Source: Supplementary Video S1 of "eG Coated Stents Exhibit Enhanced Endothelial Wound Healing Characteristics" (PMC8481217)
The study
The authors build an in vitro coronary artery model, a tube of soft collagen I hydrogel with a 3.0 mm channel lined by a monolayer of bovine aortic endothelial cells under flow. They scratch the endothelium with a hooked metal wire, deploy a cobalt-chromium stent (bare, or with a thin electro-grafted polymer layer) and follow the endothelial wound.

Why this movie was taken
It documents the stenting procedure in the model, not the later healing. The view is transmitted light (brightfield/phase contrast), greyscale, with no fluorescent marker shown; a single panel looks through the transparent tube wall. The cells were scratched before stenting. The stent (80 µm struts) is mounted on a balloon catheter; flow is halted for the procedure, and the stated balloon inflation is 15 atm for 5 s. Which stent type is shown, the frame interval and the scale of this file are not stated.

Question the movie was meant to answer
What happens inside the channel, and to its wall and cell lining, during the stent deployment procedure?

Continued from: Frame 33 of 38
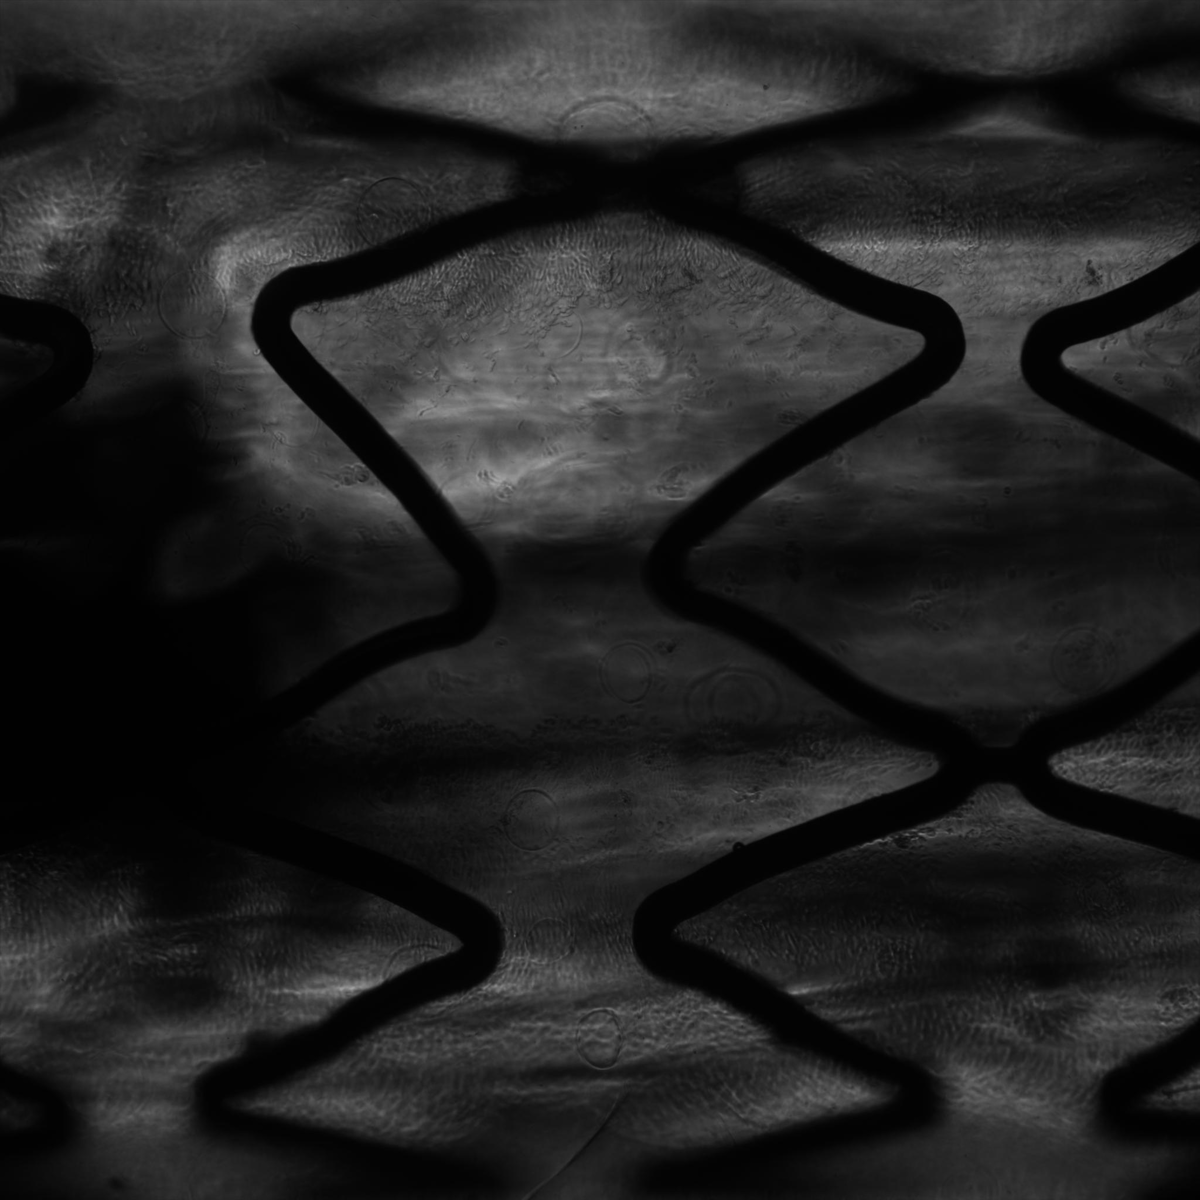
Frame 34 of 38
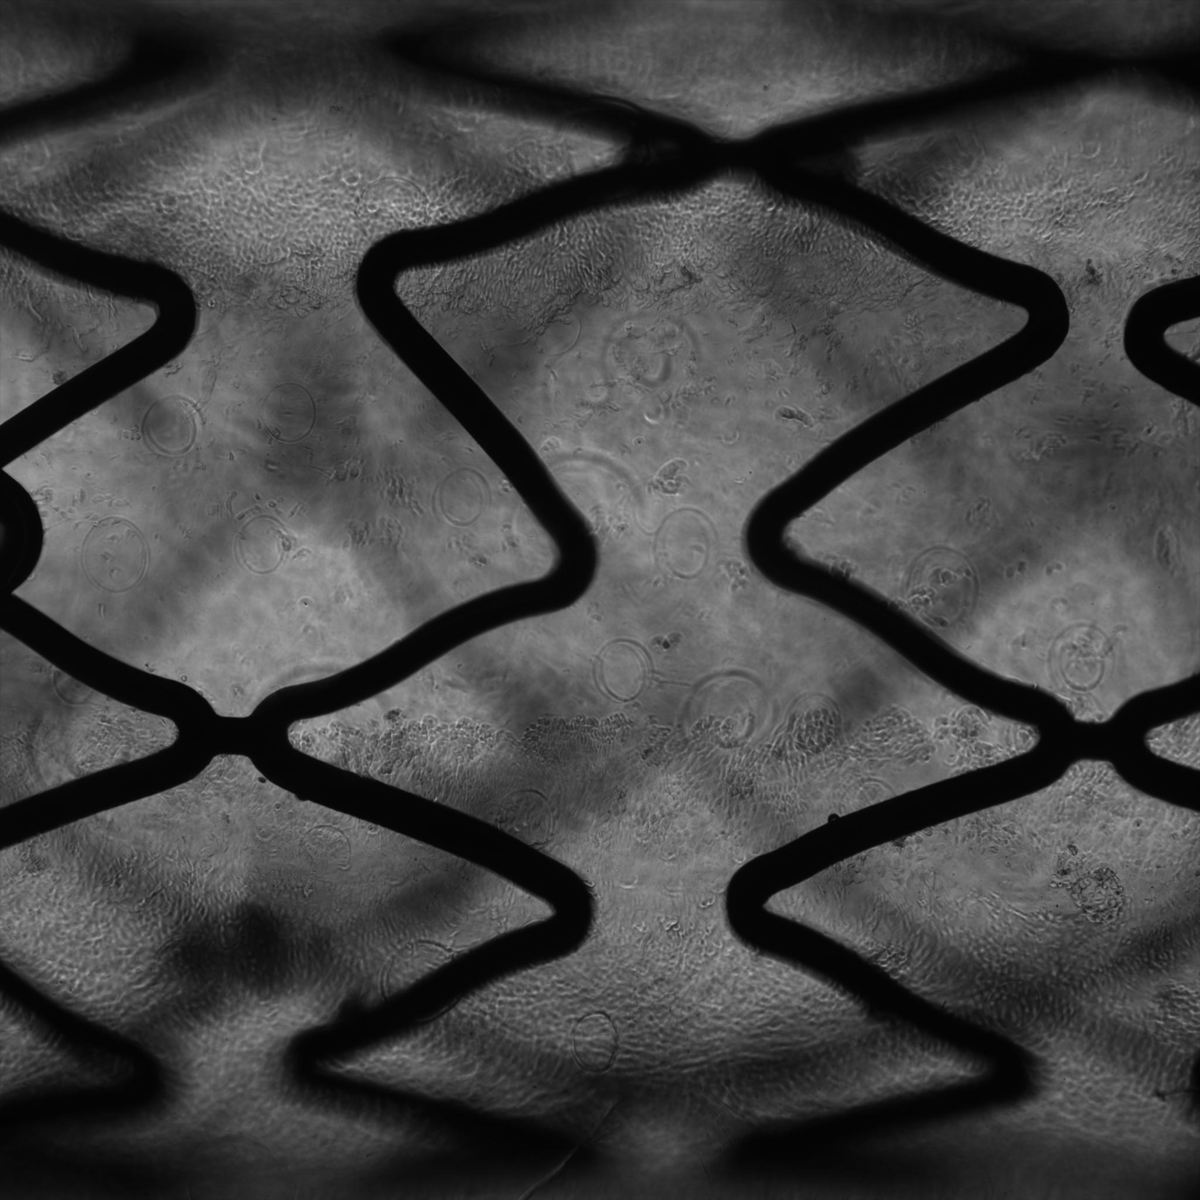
The balloon has probably now left this stretch, and the stent stands open against the wounded wall without it. The dark mass and axial streaks are gone, and light crosses the channel almost evenly. The diamond cells keep nearly their full size, so the metal's plastic set holds. The channel's original borders have not come back into view, so the collagen probably remains dilated around the stent. Withdrawal may have dragged the stent: it has moved roughly 0.25 mm axially and just under 0.1 mm sideways, with slight rotation or tilt. Gel defects scarcely move, so struts slip over the collagen.

That slip uncovers places struts had just overlain. On the better-preserved side, packed cells continue there without an obvious strut-shaped bare track, arguing against wholesale crushing, though viability remains unknown.

Both wound margins persist about 1.1 mm apart. The better-preserved one is lined by heaped, rounded cells, and several clumps in the lane keep their places, indicating residual attachment. A rounded dark edge entering the view is probably trapped air.

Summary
The model artery is a soft collagen channel lined by one endothelial sheet, held by cell–cell and cell–matrix adhesion. The frame interval is unknown, so times are frame numbers. At frame 1 a fresh scratch separates two packed fields, with torn sheet folded into clumps. By frame 3 an opaque, crimped device has entered; one field has lost a strip about 0.2–0.25 mm wide with its folded clumps, and the lane measures about 1.1 mm rather than 0.9 mm. Through frame 13 the device slides without dilating the wall. Inflation probably begins at frame 14; the mesh is open at frame 15, meets the wall near frame 17, and from frame 18 pushes it outward, reaching a plateau by frame 25. Collagen also shifts along the axis by up to roughly 0.1 mm while struts slip over it. Deflation probably starts by frame 29 and is clear at frame 30. The mesh recoils only a few percent, and the balloon has probably gone by frame 34. Packed cells remain in both fields. No migration or closure is seen, so the movie shows mechanical injury and persistence, not repair.

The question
The movie answers this in good part. The crimped stent enters, repositions, expands from about 1 mm to beyond the original channel width, and stays open without the balloon (frames 3, 15, 25, 34). The first part of the expansion takes up free space; then the channel borders move out, first scalloped between strut crowns and then by roughly 0.1 mm or more per side, and they have not returned by the end (frames 18 to 38). The lining's clearest loss comes around device entry, before expansion (frames 1 to 6), when the loosely folded tissue goes; expansion does not visibly widen the wound (frame 34), and small scratch remnants in the lane keep their places throughout. The patchy gap in the better-preserved field is present from frame 1. Strut indentation depth, crushing under struts, viability and pressure cannot be judged.

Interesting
First, device entry stripped only one wound side, leaving scattered cells. The scratch may have loosened that margin, or contact was uneven. I am fairly confident of the loss, less of its cause. Image integrin adhesions after scratching, then insert a catheter with its position controlled.

Second, the wall is stretched outward while the stent also slips along it (frames 18 to 34). Collagen dragged along the axis largely comes back, but the outward stretch persists. Surviving cells therefore probably feel both stretch and shear, although they stay packed between struts. I am fairly confident of the dilation, since both borders leave the view, and less of its exact size, because gel features at other depths move less. Track embedded beads in three dimensions, and stain junctions and dead cells along the strut paths.

Third, probable air pockets touch or overlie the lining (frames 17 to 29). Their interfaces could dry or detach cells, and a raft of joined cells appears loose on the sparse side just as one pocket empties (frame 19), although packed sheet remained where another retreated. I am fairly confident of air, uncertain of harm. Compare degassed and bubble-containing deployments using live–dead staining. This also matters for interpreting later healing, because bubble injury could be mistaken for a stent effect.

